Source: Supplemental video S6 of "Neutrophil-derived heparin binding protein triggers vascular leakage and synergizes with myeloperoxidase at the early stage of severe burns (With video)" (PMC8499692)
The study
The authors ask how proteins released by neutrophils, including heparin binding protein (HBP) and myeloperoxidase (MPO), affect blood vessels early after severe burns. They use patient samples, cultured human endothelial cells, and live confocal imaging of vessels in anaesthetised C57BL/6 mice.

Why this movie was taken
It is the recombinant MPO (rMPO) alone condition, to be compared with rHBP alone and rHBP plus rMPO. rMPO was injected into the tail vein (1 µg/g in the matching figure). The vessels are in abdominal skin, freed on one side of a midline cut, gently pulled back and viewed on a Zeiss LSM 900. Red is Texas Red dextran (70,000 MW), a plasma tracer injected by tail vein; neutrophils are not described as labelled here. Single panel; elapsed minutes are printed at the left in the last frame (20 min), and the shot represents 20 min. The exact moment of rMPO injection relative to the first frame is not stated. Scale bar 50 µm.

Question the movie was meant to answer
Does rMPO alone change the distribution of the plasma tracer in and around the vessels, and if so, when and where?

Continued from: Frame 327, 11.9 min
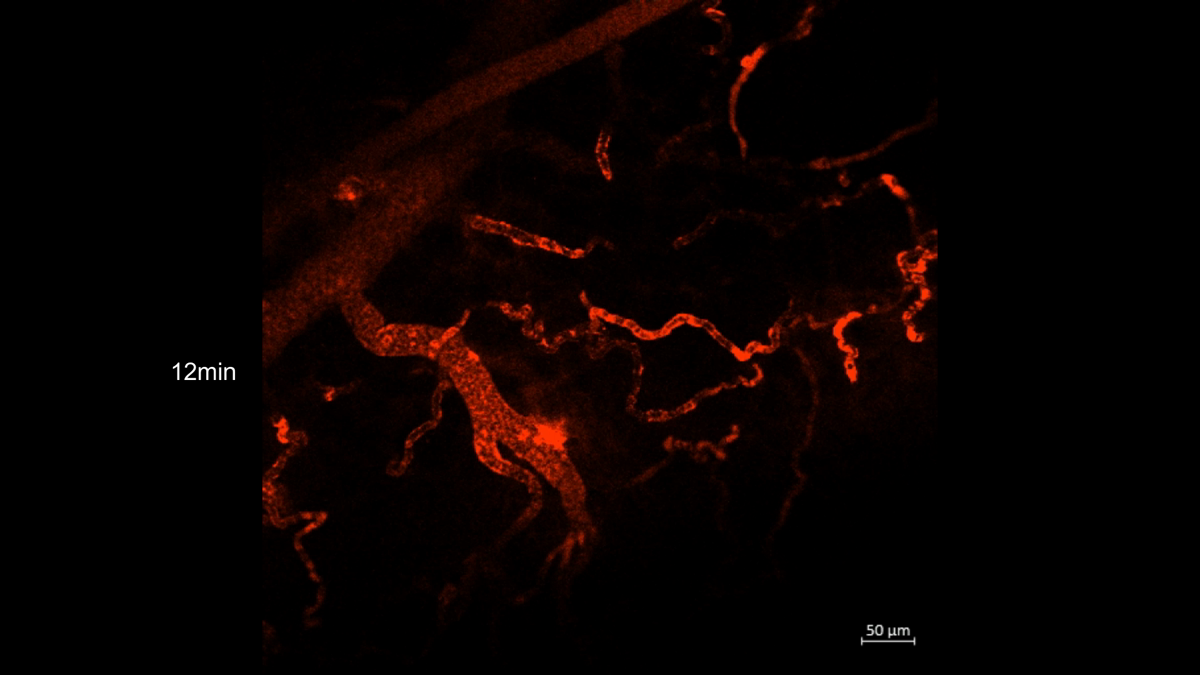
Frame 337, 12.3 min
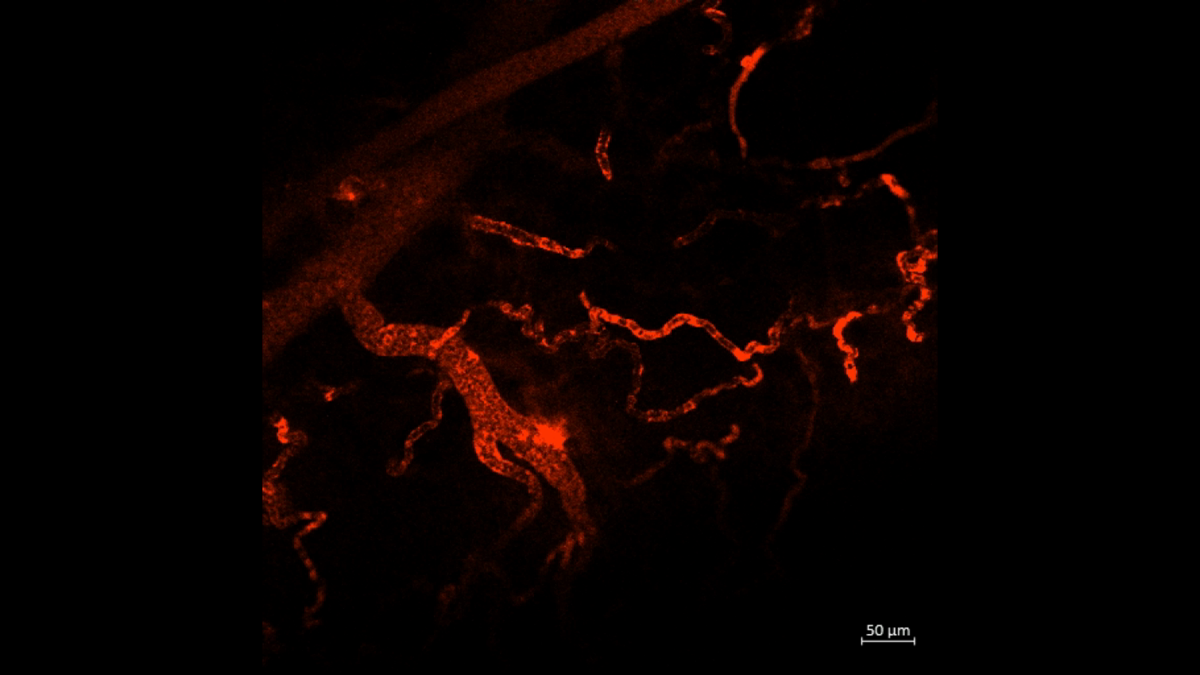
The venular trunk changes little over this short interval. The compact patch on its margin stays bright, perhaps with a slightly more ragged edge, and the faint dextran haze reaching toward the capillary loop gains only slightly. If plasma is escaping here, it is seeping slowly; a widening gap between endothelial cells should have fed the haze faster.

Nearer the venule, a ring roughly 10 µm across stands out inside the trunk. It has moved about 8 µm since 11 min, away from the venule, at the same 5 to 10 µm/min as the blood column around it. It is therefore carried by nearly stagnant blood rather than stuck to the endothelium, and it is not the mouth of a branch. It could be an unlabelled leukocyte outlined by dextran or a small cluster of red cells. It has no haze beside it, so it does not mark a second leak. Both large vessels keep their calibre, and the trunk's barrier change remains focal.

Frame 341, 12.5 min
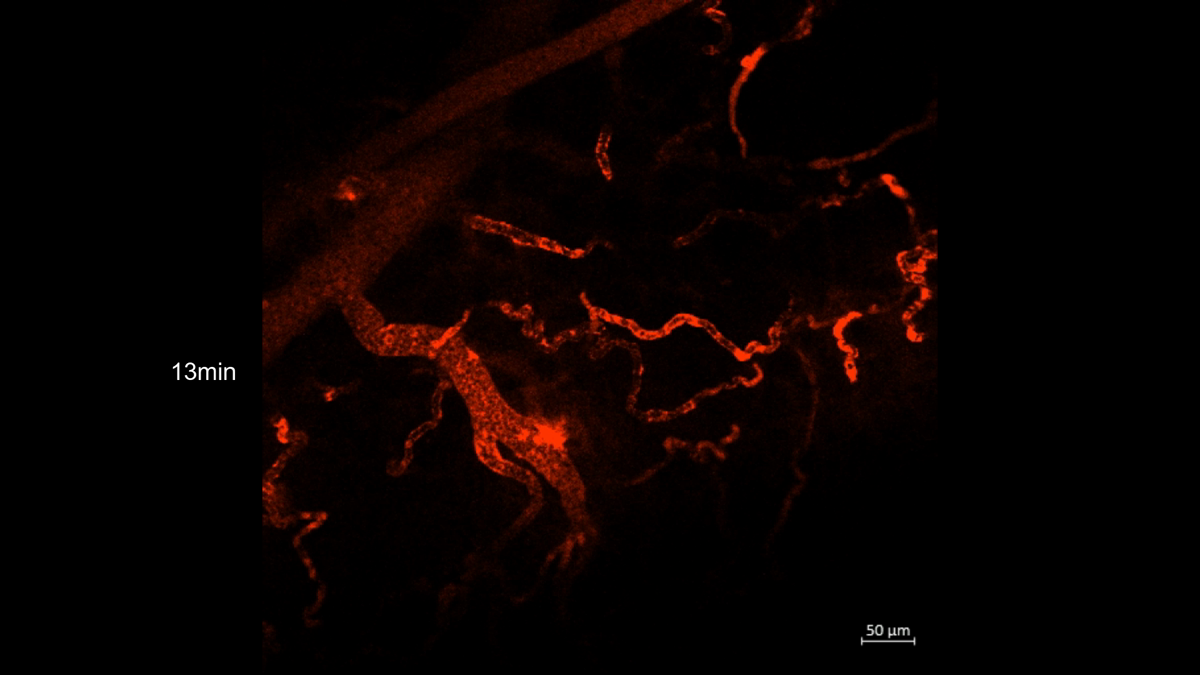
The microcirculation shows no clear new response as the printed clock reaches 13 min. On the venular trunk, the compact patch keeps its size and ragged edge, and the dextran haze beside it gains too little to separate from noise. That fits a slow seep, or tracer already held in matrix or a perivascular cell, but the interval is too short to separate them. It does argue against a sudden widening of junctional gaps after MPO.

The roughly 10 µm ring inside the trunk shifts by about a micrometre, keeping pace with the backward creep of the blood around it, as a cell carried in nearly stagnant plasma would.

A very faint glow lies around the far capillary tuft. It hardly differs from the last view but has built up slowly since about 11 min, so a second weak seep is possible, although out-of-focus capillaries could also contribute. Vessel calibres hold, and the large vessels show no new tracer outside their walls.

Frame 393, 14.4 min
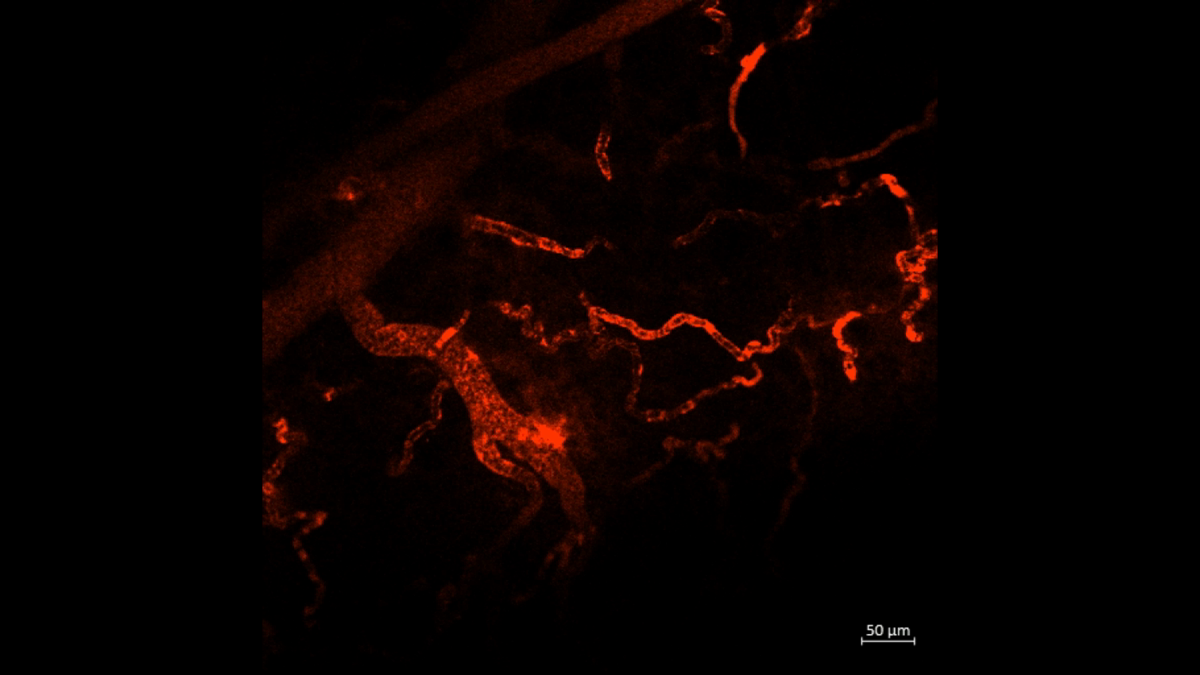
The venular trunk has probably leaked a little more plasma. The dextran haze beside the marginal patch is somewhat stronger, reaching along the trunk's tissue side toward the capillaries above it as well as toward the loop, while the compact core does not enlarge. Tracer spreading outward from a fixed source fits continued slow escape through a few loosened junctions, with diffusion through loose matrix outpacing drainage. Tracer simply held in matrix or a perivascular cell no longer explains the whole signal.

The larger relative change is now around the far capillary tuft, where the tissue glow has risen by more than half since 12.5 min. The tuft's capillaries are in sharp focus, so a second slow seep, from capillaries or small venules there, becomes more plausible.

The large vessels dim further as both hazes grow, so overall brightness is not the cause, though focal drift may exaggerate it. The roughly 10 µm ring has drifted another 10 µm or so away from the venule with the creeping blood and leaves no haze along its path. The trunk keeps its calibre. The barrier change is patchy, and whether MPO caused it is unresolved.

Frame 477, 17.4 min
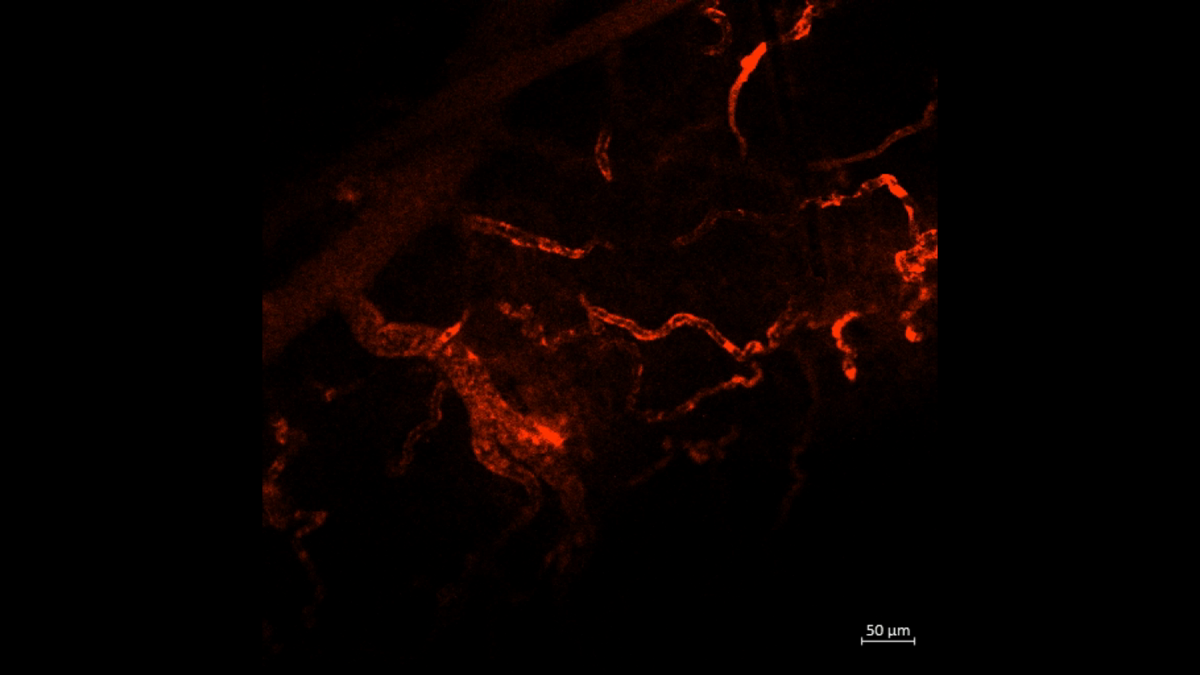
The tissue around the far capillary tuft is now the part gaining most tracer. Its glow has about doubled since 14.4 min and is crossed by thin dark lines that may be matrix fibres outlined by dextran. The tuft's capillaries stay sharp while the large vessels fade, so blur from deeper vessels is a poor explanation; a slow second seep there is now likely, though a shallower focal plane may add to it. A weaker haze has also risen in the tissue between the tuft and the trunk.

Beside the venular trunk, the haze peaked near 15 min and has since fallen by about a fifth, while the bright core has shrunk toward a short streak. The trunk's own signal fell by about the same fraction, so this can be read as focal drift or less visible tracer rather than proof that the leak has slackened. The haze still fills much of the space toward the capillary loop, and the trunk's tissue-side edge below the core blurs into it.

Blood in the trunk continues its slow backward creep, at about 8 µm/min. The large vessels keep their calibre and show no halo, so barrier loss after MPO is modest and patchy.

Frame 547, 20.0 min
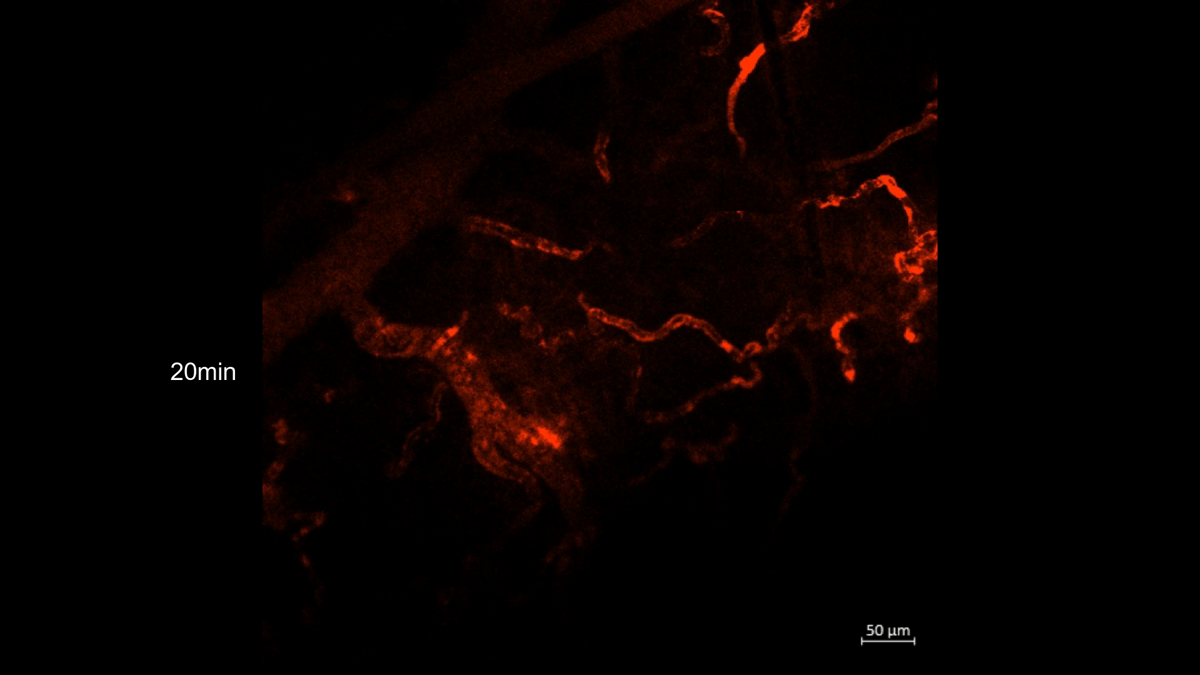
By the end, at 20 min on the printed clock, the two leak areas have diverged. Beside the venular trunk the dextran haze has faded by about a fifth since 17.4 min and the bright core has become a smaller, more broken streak, but the trunk itself has dimmed by nearly as much. Focal drift could explain all three, so it is unclear whether escape there has slowed or drainage has caught up. Around the far capillary tuft the glow has risen a little further and is now the strongest haze in the tissue, which makes a second seep likely.

Blood in the trunk stopped near 18 min and turned again, creeping toward the venule at about 5 to 10 µm/min. The column is sloshing with almost no net flow, so this bed is still close to stasis.

The large vessels and the trunk's root dim without a halo, consistent with focal drift, though some plasma clearance of dextran is possible. Across 20 min, the large vessels retained plasma while tracer escaped gradually at the trunk and the capillary tuft after rMPO alone. Only a vehicle control could separate MPO from surgical injury and poor perfusion.

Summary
Continuous endothelium keeps most 70 kDa dextran in the plasma, and venular junctions usually loosen first in inflammation. From 0 to about 4 min, this skin bed held its tracer: the tissue beside the probable arteriole, venule and branching venular trunk stayed dark. Its blood, however, was nearly at a standstill, creeping at tens of µm/min or less. The trunk's column slowed, reversed near 9 min and turned again near 18 min. One small bright spot on the trunk's margin, present at the start, brightened from about 4 min and widened by 8 min. A haze beside it grew slowly, spread several tens of micrometres toward the capillary loop, peaked near 15 min and then faded with the trunk's own signal. A second haze appeared around the far capillary tuft from about 11 min and kept rising to become the strongest by 20 min. This fits slow plasma escape at a few sites. The large vessels showed no halo or obvious calibre change; their late dimming mostly reflects focal drift.

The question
Partly answered. After rMPO alone, tracer distribution changed gradually and patchily, first at the venular trunk and later around the capillary tuft. The 0.0 and 1.0 min frames show dark tissue, 10.3 min shows a patch with only faint haze, and 14.4 and 20.0 min show tracer in the tissue at both places. There was no opening of the large vessels. Part of the trunk's gain came in two single-image jumps near 10.4 and 10.8 min, when the large vessels dimmed, so refocusing exaggerates its timing and size. The slow rise before and after those jumps is still unexplained by them. In the study's sham movie, filmed for 30 min, tissue stayed dark in the dextran view despite focus changes, which supports a real leak here. But sham is not a vehicle injection, the rMPO injection time is unknown, and this is one field, so MPO's causal role is likely rather than shown.

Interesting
1. The first leak arose where dextran was already concentrated at the start. That stretch of venule may have been weakened by surgery, or a perivascular macrophage may sit there. I am fairly confident of the match in position, but not of the cause. Vehicle controls, a longer pre-injection baseline and VE-cadherin and macrophage labels would test this.

2. Flow was close to arrest, and the trunk's column reversed twice. A ring about 10 µm across drifted with it at about 7 µm/min, so it was carried, not stuck. In mouse ear skin, arteriolar red cells move above 100 µm per second (PMC6048163). Constriction upstream, plugged vessels, thickened blood after fluid loss, or the surgery itself could be responsible; some small sham vessels also seemed to creep. The motion is clear, its cause unknown. Line scans before and after rMPO, with blood pressure and Ly6G labelling, would decide.

3. Several capillaries in the later frames show bright margins around a darker core. A plasma sleeve around a nearly stalled red-cell column fits the slow flow, but dextran could also coat or enter the endothelium, perhaps helped by MPO's charge. The pattern is clear, its cause uncertain. Glycocalyx labelling and heat-inactivated MPO, which should keep much of its charge but lose enzyme activity, could separate these.

